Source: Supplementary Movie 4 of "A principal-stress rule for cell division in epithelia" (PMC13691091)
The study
The authors grow epithelial monolayers on soft, bead-coated substrates, measure the traction forces cells exert, infer the stress within the sheet from them, and compare cell shape, stress and cell division over time.

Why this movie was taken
It follows an untreated wild-type MDCK (dog kidney) monolayer, confluent or nearly so at the start and left to keep growing. Grey is phase contrast. Red bars show the local principal stress orientation, calculated rather than a stain; the methods say bar length in such fields is weighted by stress anisotropy. It corresponds to Movie 1, which shows the cell-shape director instead. One frame every 5 min; the left clock (h:min) runs from 00:00 to 23:15. Scale bar 80 µm. There are two side-by-side panels: the right one reads 00:10 in both the first and last frames and appears to be a still image, though this is not explained.

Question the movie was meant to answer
How do the cells and the pattern of stress orientation in the sheet behave over about a day of growth?

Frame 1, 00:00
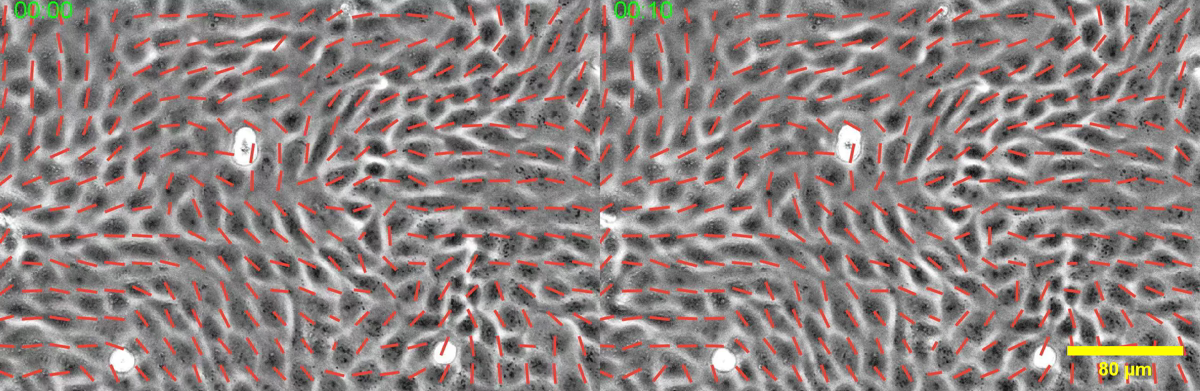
The MDCK sheet is a single layer of kidney epithelial cells, held together by E-cadherin junctions that link their actomyosin cortices and anchored to the soft substrate by integrin adhesions. Each cell contracts and crawls, and whatever pull the substrate does not balance passes through the junctions to its neighbours. That is why stress within the sheet can be inferred from substrate traction, and why its orientation can be coordinated over many cells. Cells also grow and divide, which adds crowding and local disturbance. The experiment asks how this stress pattern and the cells change together over about a day without treatment.

At the start the sheet is essentially confluent, with no obvious gaps, and many cells are still broad or elongated, so it probably has room to become denser. Stress orientation is already ordered in patches: neighbouring bars agree over several cell widths, then turn sharply where patches meet, as around the bright body in the close-up. The bars are nearly equal in length, so they show direction far better than strength. The cells' long axes broadly follow the bars: measured against the companion cell-shape director of the same field, agreement is about 0.66 on a scale where 0 is random and 1 is perfect, though it is not uniform. The oblong bright body, sharply outlined with dark material at its centre, could be a mitotic cell or a dead or loosely attached cell lying on the sheet; the two other bright round cells are equally open, and one frame cannot settle this.

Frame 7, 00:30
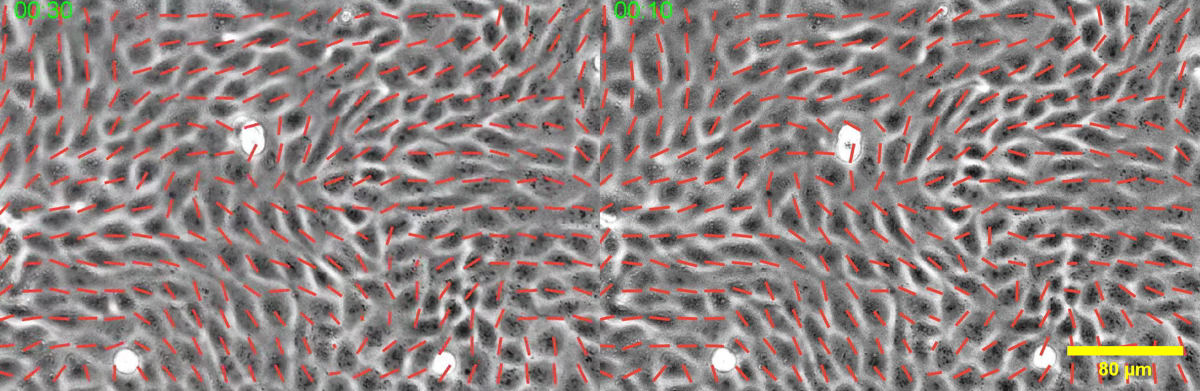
The sheet keeps its stress pattern over this half hour, but the pattern turns locally where patches meet. Inside the ordered patches the stress axis barely moves, whereas beside the large bright body several bars rotate progressively, one just to its upper right swinging from diagonal to nearly upright. Small shifts in how neighbouring cells pull could do this, because competing directions nearly cancel at a patch boundary. The spindle-shaped cells nearby stay aligned with the stress, so shape and stress agree there without showing which leads.

The bright body has not divided. Its outline shortens from oblong towards round, as a loose two-part body tipping over would, and its central dark material becomes harder to see. From about 00:20 a faint bright rim forms against its upper-left edge, probably a sheet cell drawing in beside or beneath it, though a bulge of the body itself could look similar. A loose or dead body is therefore more likely than mitosis. The other two round cells keep their form. To its right, two compact dark cells, separated by a bright border, become less conspicuous, perhaps recent daughters spreading back into the sheet.

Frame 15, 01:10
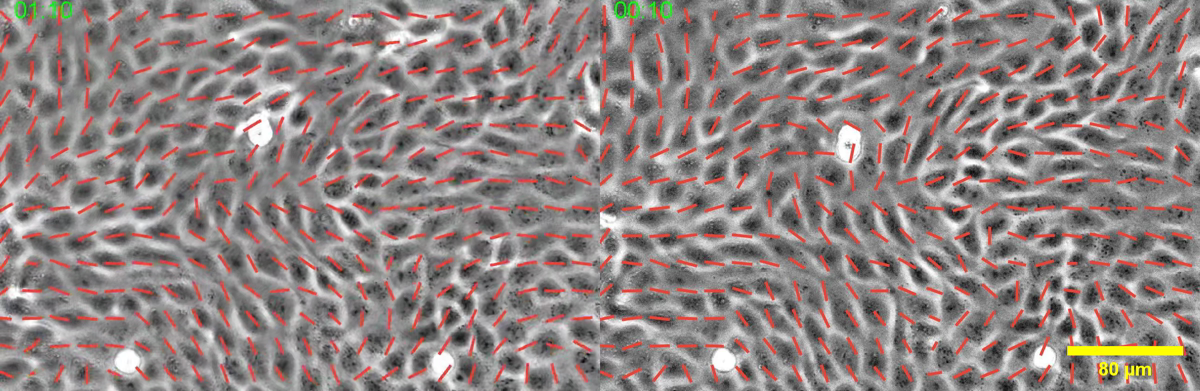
The sheet reorganises mainly at the patch boundary around the large bright body. Just below this body, the stress axis turns through upright onto the opposite diagonal, and the nearly upright axes to its right tilt the same way. The diagonal order above and to the right therefore reaches further down, meeting the oppositely slanted lower patch at a clearer chevron-like boundary. The patch interiors change little. Because the turn is progressive, gradual rebalancing of cell pulls is more likely than calculation noise, but any role of the cells beside the body is unproven.

Against the upper-left edge of the body, the bright rim becomes beaded by 00:40, then from 00:45 a bright lobe merges with the body's outline, and bright borders spread towards its upper-right neighbours by 01:00. The body beneath keeps a rounded outline, so the lobe is probably a sheet cell that has rounded up against it; division and death are both possible, and no daughters can yet be recognised. The two lower round cells keep their size and form while shifting only a few micrometres for over an hour, which favours dead or loosely attached cells over active division.

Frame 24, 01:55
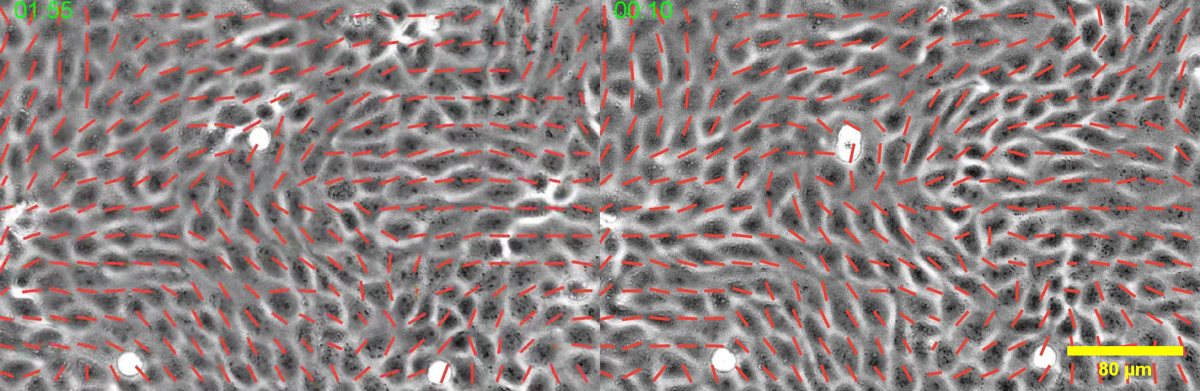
A cell in the right-hand patch, where stress runs sideways, divides along the local stress axis. Between 00:55 and 01:15 it draws in and becomes compact and dark beside a pale upright border. At 01:20–01:25 it shows upright stripes and is pinched by bright notches above and below, probably separating chromosomes and a cleavage furrow, and by 01:30 a bright upright border parts two compact dark daughters. Its neighbours are also elongated sideways, so spindle alignment with cell shape would predict the same axis, and one division cannot separate shape from stress. The surrounding stress bars barely turn, so any effect of this division on stress direction is too small or brief to show here.

The daughters match the compact pair seen earlier, supporting that they were recent daughters. Higher in this patch, another cell draws in within a bright rim by 01:35, is bright and ragged at 01:45, and by 01:55 has given way to one dark cell beside a rimmed one, so a second division is likely. A cell near the top follows a similar course. Toward the lower patch, stress axes still rotate locally.

At the large bright body, the bright lobe on its edge opens by 01:25–01:30 into dark cells flanked by bright borders, which stay in the sheet. The body itself is left smooth and round, like the two unchanged bright cells, supporting that it is loose and dead rather than dividing.

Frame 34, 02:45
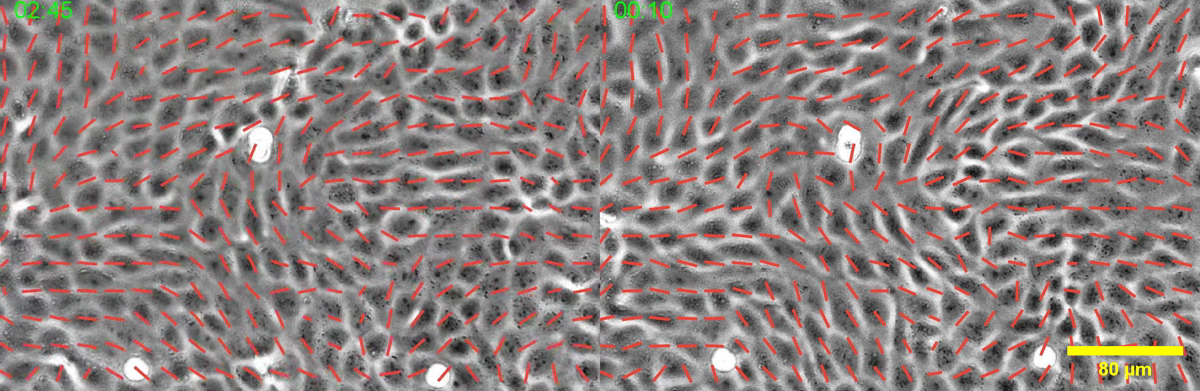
The sheet keeps its large stress patches but rearranges the boundary beneath the large bright body. There, the stress axis turns toward upright within about 20 minutes, then largely holds, giving a wider near-vertical strip between the sideways patch and the oppositely slanted one. Because several neighbouring axes settle together while the patch interiors barely move, a lasting rebalancing of pulls is likelier than calculation noise. Cells in this strip are also elongated steeply, so shape and stress still broadly agree.

The bright body becomes oblong again and shows internal outlines, without yielding daughters. Because it was oblong at the start and round in between, a loose two-part body tipping end-on and back explains this more simply than shrinking and swelling. Just above it, a bright-rimmed oval cell gives way to two dark profiles stacked nearly upright, across the shallower local stress axis. This may be a division, but without visible chromosome separation it is not secure.

In the right-hand patch, the upper rounded cell resolves by 02:05–02:15 into two compact dark cells parted by a bright band and lying nearly along the sideways stress, so it probably divided. A cell near the top also ends as a dark pair. The bright border between the first daughters narrows but persists, so they are only slowly flattening back.

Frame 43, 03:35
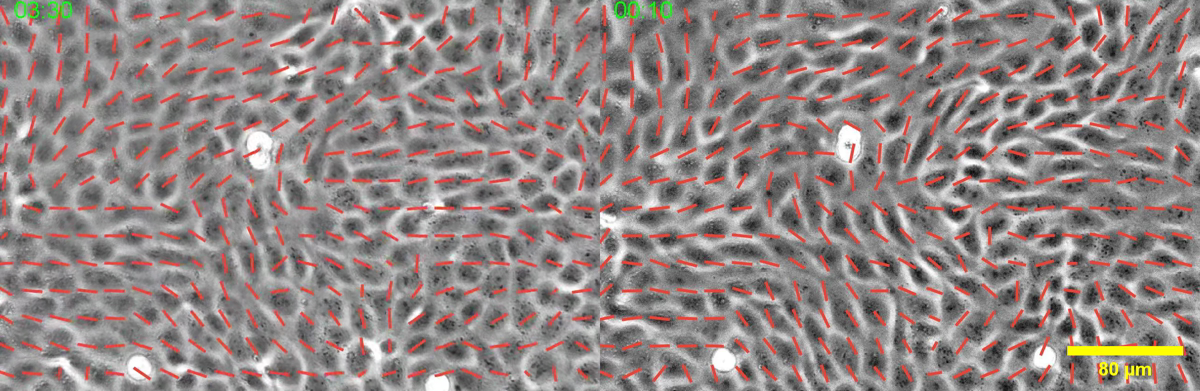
The sheet now brings a disordered spot in its lower middle into line. There, short, disagreeing bars turn parallel to the slanted patch on their left, mostly between 02:50 and 03:10, and the shortest lengthen as they come to agree. The slanted patch thus spreads toward the right, probably because several cells come to pull along a shared axis. The gain is in shared direction: the companion stress map of this field shows no matching lasting rise in anisotropy there.

At the lower edge of this area, a dark cell rounds up within a bright rim by 02:40–03:10, then abruptly becomes bright and ragged at 03:15. By 03:30 a bright wedge separates a granular cell from a compact dark one, and both remain in the sheet. That outcome favours a division with blebbing over apoptosis, though chromosome separation is not visible. Much of the stress change precedes the ragged phase, so that phase did not start it, though the rounding might contribute.

The near-vertical strip does not hold everywhere: beneath the large bright body some bars shrink to a stub as neighbouring directions conflict, and the axis at that body turns progressively toward sideways. The patch interiors hold.

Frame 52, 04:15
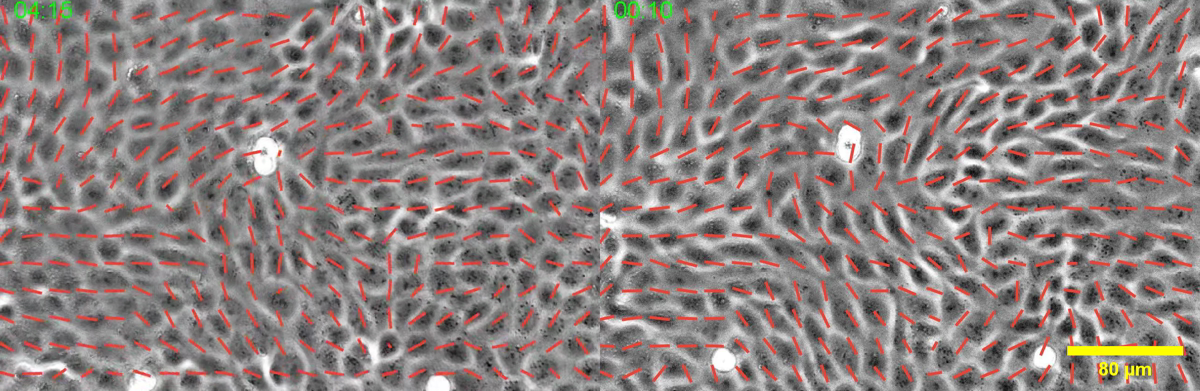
The sheet narrows its upright-stress zone beside the large bright cell, and the meeting point of the patches becomes sharper. Just to that cell's right, upright stress persists until about 03:50, then one axis turns quickly to a shallow diagonal and its neighbour shrinks almost to nothing by 04:15. There, pulls in different directions probably nearly cancel. The axis on the bright cell flips steep at 03:40 and back five minutes later, so single turns at this core deserve little weight.

Further right, inside the sideways patch, one axis turns progressively from shallow to upright by 04:10, next to a dark, steeply shaped cell. Local contraction or crowding could explain this, but the cell shows no division.

The bright cell pinches into two unequal lobes without spreading daughters, which fits a fragmenting dead cell or two overlapping loose cells. The lower-left round cell drifts several micrometres while the other lower round cell stays put, supporting loose attachment.

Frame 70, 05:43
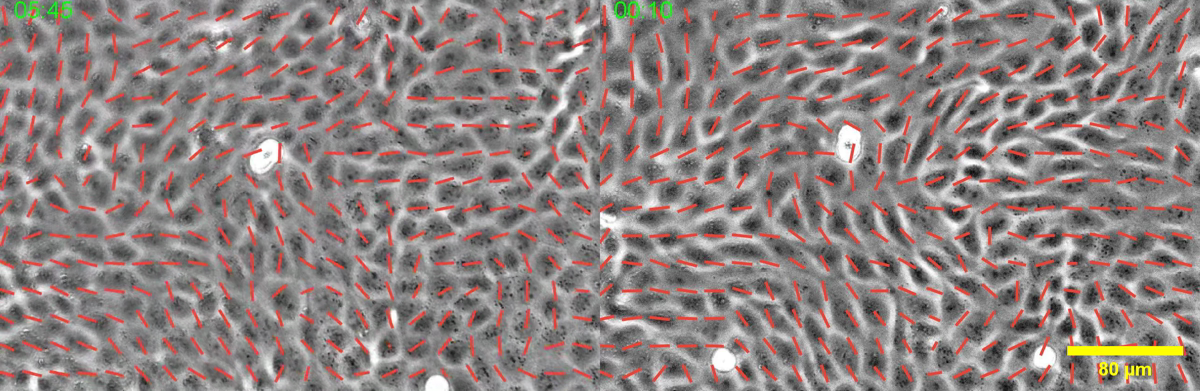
The sheet extends its steep-stress zone to the left of the large bright body. There, several neighbouring axes turn progressively from diagonal toward upright, mainly between 04:30 and 05:00, then largely hold until 05:45, while the sideways patch below barely changes. Cells there show no matching turn in shape, so altered pulling through their junctions is likelier than reshaping.

Three cells around this zone become ragged and granular in turn. The uppermost, already rough at 04:15, gives way to a compact dark cell beside a bright wedge by 04:50; another roughens by 05:10 and a third by 05:20. Apoptotic blebbing is plausible, but none visibly leaves the sheet, and dividing cells can bleb too.

Near the upper right, a bright cell at 05:05 leaves a bright wedge between two stacked dark cells, which are probably daughters. After 05:35 the streak lengthens abruptly into a steep seam because two neighbouring cells, one above the other, draw in within bright borders; both could be entering mitosis or starting to extrude. The lower-left round body slides out of view past the edge of the imaged area shortly after 04:10, fitting loose material carried over the sheet.

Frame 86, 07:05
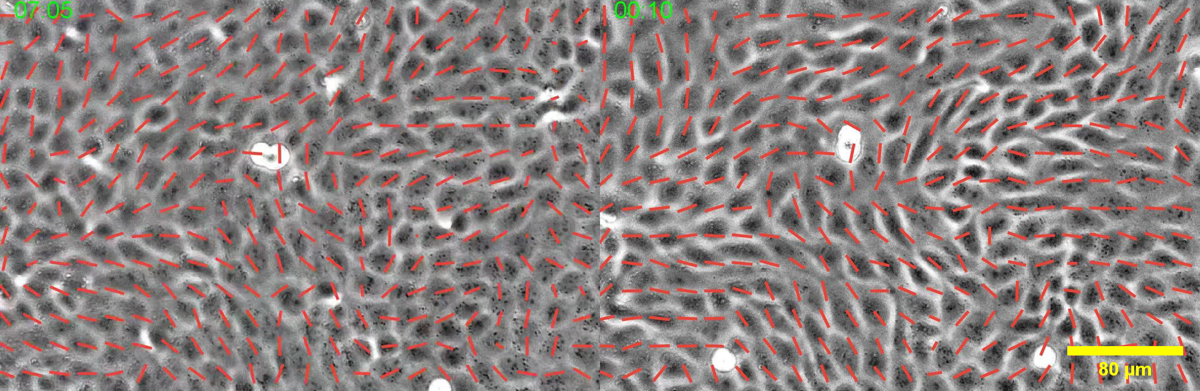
The sheet appears to be adding cells while its patches hold. The roughened cell left of the large bright body gives way to a bright wedge by 06:00; this narrows to a strip between two compact dark cells, then fades by 07:05. That matches the earlier clear division, so division with blebbing now looks likelier than apoptosis, though I see no chromosomes separate.

Above and to the right, another cell rounds within a bright rim by 06:25 and shows a bright wedge by 07:05. Beside it, one stress axis swings toward the opposite diagonal for about 35 minutes and then returns, so a rounding cell probably can disturb stress briefly.

Below and left of the large bright body, one bar shortens by about half around 06:35–06:45 before stress re-forms sideways, eroding the recent steep zone. The companion stress map of this field stays near 1,200 Pa·µm there, so neighbouring directions probably conflict during the turn rather than stress losing its anisotropy.

At the upper right, the two drawn-in cells of the seam become bright and ragged by about 06:25–06:55, the lower one first, and bright bands remain between dark cells by 07:05. These look like two adjacent divisions rather than a gap that opened and closed. The two-lobed bright body still yields no spreading daughters.

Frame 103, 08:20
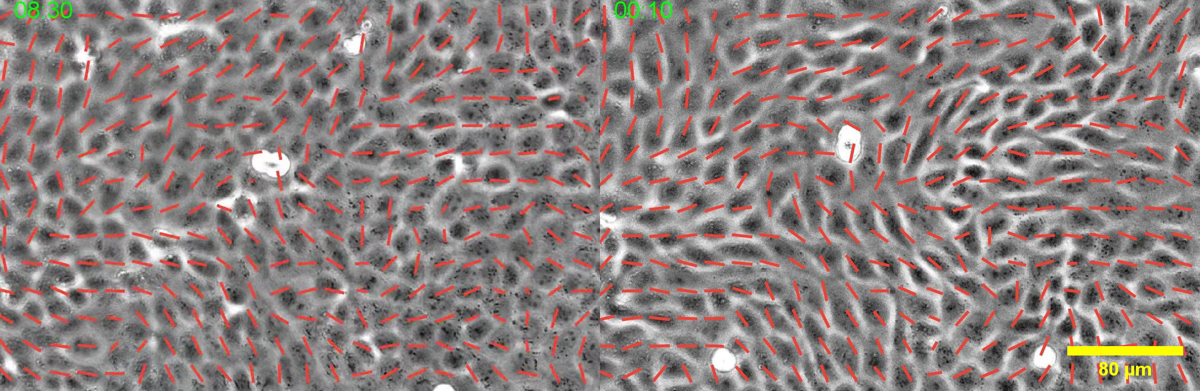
The sheet appears to enter a local burst of cell division below and left of the large bright body, while nearer the top it expels a cell. Four cells below the body go through a similar sequence, none visibly in step: each becomes granular or ragged, then leaves a bright wedge beside compact dark cells. The last starts near the body around 07:35 and is brightest at 08:00. Because this sequence recurs in cells that stay in the sheet, division with blebbing remains likelier than apoptosis, though I still see no chromosomes separate. In the clearest case the wedge lies between dark cells side by side, roughly along the sideways stress; the other axes are uncertain.

Nearer the top, a flat cell abruptly becomes a dark polygon with sharp bright borders between 07:15 and 07:20, shrinks until 07:40, and is replaced by a bright round body by 07:45, with no hole left beneath. In other MDCK work, brief shrinkage with brightened borders precedes extrusion of live cells (PMC12571905), so extrusion is far likelier than mitosis here. No caspase marker shows whether the cell was dying.

Despite this, the sideways and slanted stress patches hold. Beside the last dividing cell one short axis turns upright at 07:55–08:00 and is back by 08:10, too brief to rely on. At the upper right, two bright bands persist between stacked dark cells, lying across the sideways stress there; if these are daughters, not every division follows the local stress axis.

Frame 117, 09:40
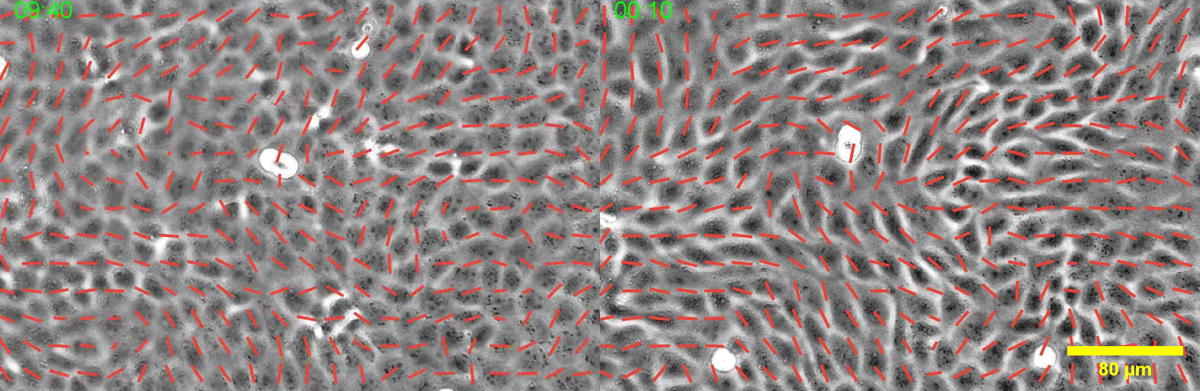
Division-like activity in the sheet now spreads to the upper right of the large bright body. One cell there rounds within a bright rim by 09:15 and shows a bright wedge by 09:40; a neighbour turns granular from about 09:05, then becomes ragged and bright. In the right-hand patch, two compact dark cells flank a bright gap along the sideways stress, as in the clear early division. Below the large bright body, the earlier wedge nearly fades, supporting daughters flattening back. Lower in the sheet, bright borders radiate around a ragged cell from 08:55; that could be extrusion or division.

Under the recently expelled body near the top, three steep or diagonal axes turn sideways or onto the opposite diagonal, mainly between 08:55 and 09:05; two hold, while the third swings back toward steep by 09:40. This comes more than an hour after the expulsion and just before the nearby visible rounding, so neither obviously starts it and rebalanced pulling is the likelier cause. The expelled body becomes smooth and stays in place without yielding daughters, as extrusion predicts.

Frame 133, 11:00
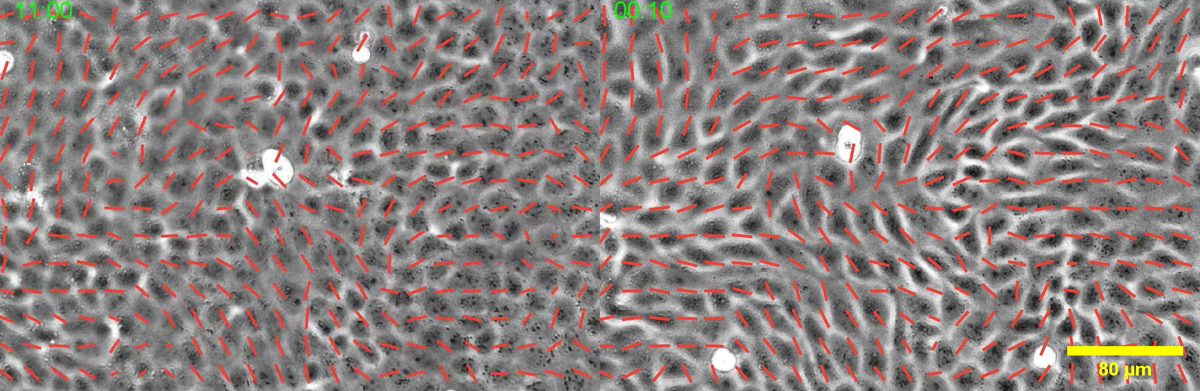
The sheet keeps dividing while the slanted stress patch below the large bright cell grows more continuous. At its lower edge, several sideways axes swing onto the slanted diagonal between 09:40 and 10:05, as the ragged cell there gives way to compact dark cells around a bright wedge, then mostly hold. Stress may be recovering from that cell's rounding, though rebalanced pulls would look similar. That outcome makes division likelier than the extrusion I had left open.

At the patch's upper end, the axis at the large bright cell's lower edge turns progressively through upright onto the same diagonal. Two cells, left and right of this point, are granular by about 10:20 and bright and ragged by 11:00, repeating the sequence that earlier ended in apparent daughters. Because the turn begins before their ragged phase, that phase did not start it; earlier rounding might contribute.

The two-lobed bright cell swings upright as its left neighbour draws in, fitting loose material resting on a moving sheet.

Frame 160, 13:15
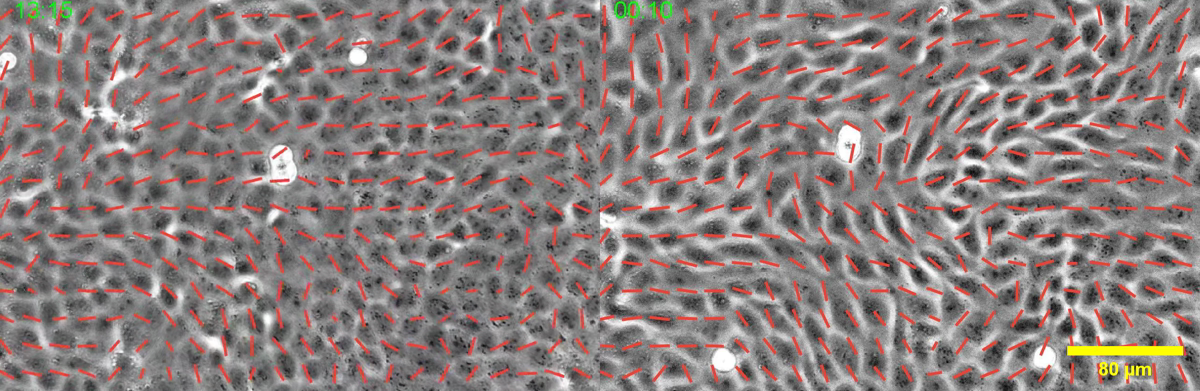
The sheet joins its left and right sideways stress patches into one band beneath the large bright cell. Left of that cell, several diagonal axes flatten progressively, mainly between 11:45 and 12:30, and those at its lower edge follow by 13:15. The slanted patch loses its lower edge too, where axes turn through upright toward the opposite diagonal, so the continuity I described at 11:00 was temporary. Coordinated rebalancing of pulls is probable.

Division-like activity continues. The bright cell's ragged left neighbour gives way to a compact dark cell beside a fading wedge, and several cells below repeat this sequence, the nearest between about 12:10 and 12:50. The flattening began before that one's wedge, which therefore did not start it. In the upper left, a granular area with bright borders persists throughout, making extrusion more plausible there.

Most cells are now smaller and rounder than in the early reference image, consistent with crowding. Ordered stress therefore persists without strongly elongated cells, weakening the early shape–stress match.

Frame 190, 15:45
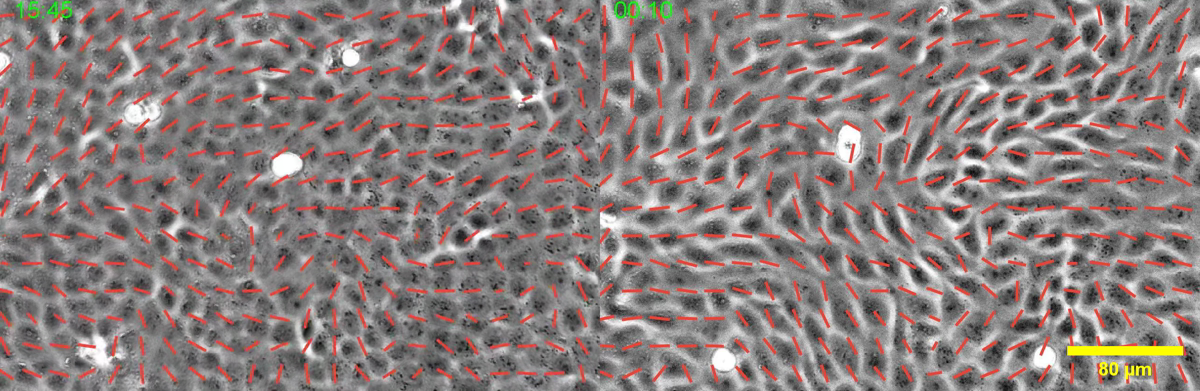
The sheet expels a cell at the upper left, and the sideways stress band below it breaks up. The broad granular cell there stays ringed by bright borders until 14:30; one frame later, at 14:35, two round, bright bodies sit along its lower edge and then barely change, and the sheet beneath shows no lasting hole. This favours extrusion of a fragmenting cell, with neighbours probably closing in underneath. Stress axes along its lower edge turn steep one after another between about 13:30 and 14:20, before the bodies appear, so altered pulling by the cell or its neighbours may precede expulsion; one of them then returns to diagonal.

Between there and the large bright body, sideways axes turn diagonal or upright, mainly between 14:30 and 14:55, and largely hold. The continuous band at 13:15 was therefore temporary. Most of this turn comes within 20 minutes of the bodies' appearance, so extrusion could contribute, but some axes are already turning before it.

The two central bright lobes overlap into one smooth oval outline and swing sideways, fitting loose material. In the right-hand patch, a ragged cell leaves a bright wedge that lengthens diagonally; division or partial separation between cells could explain this.

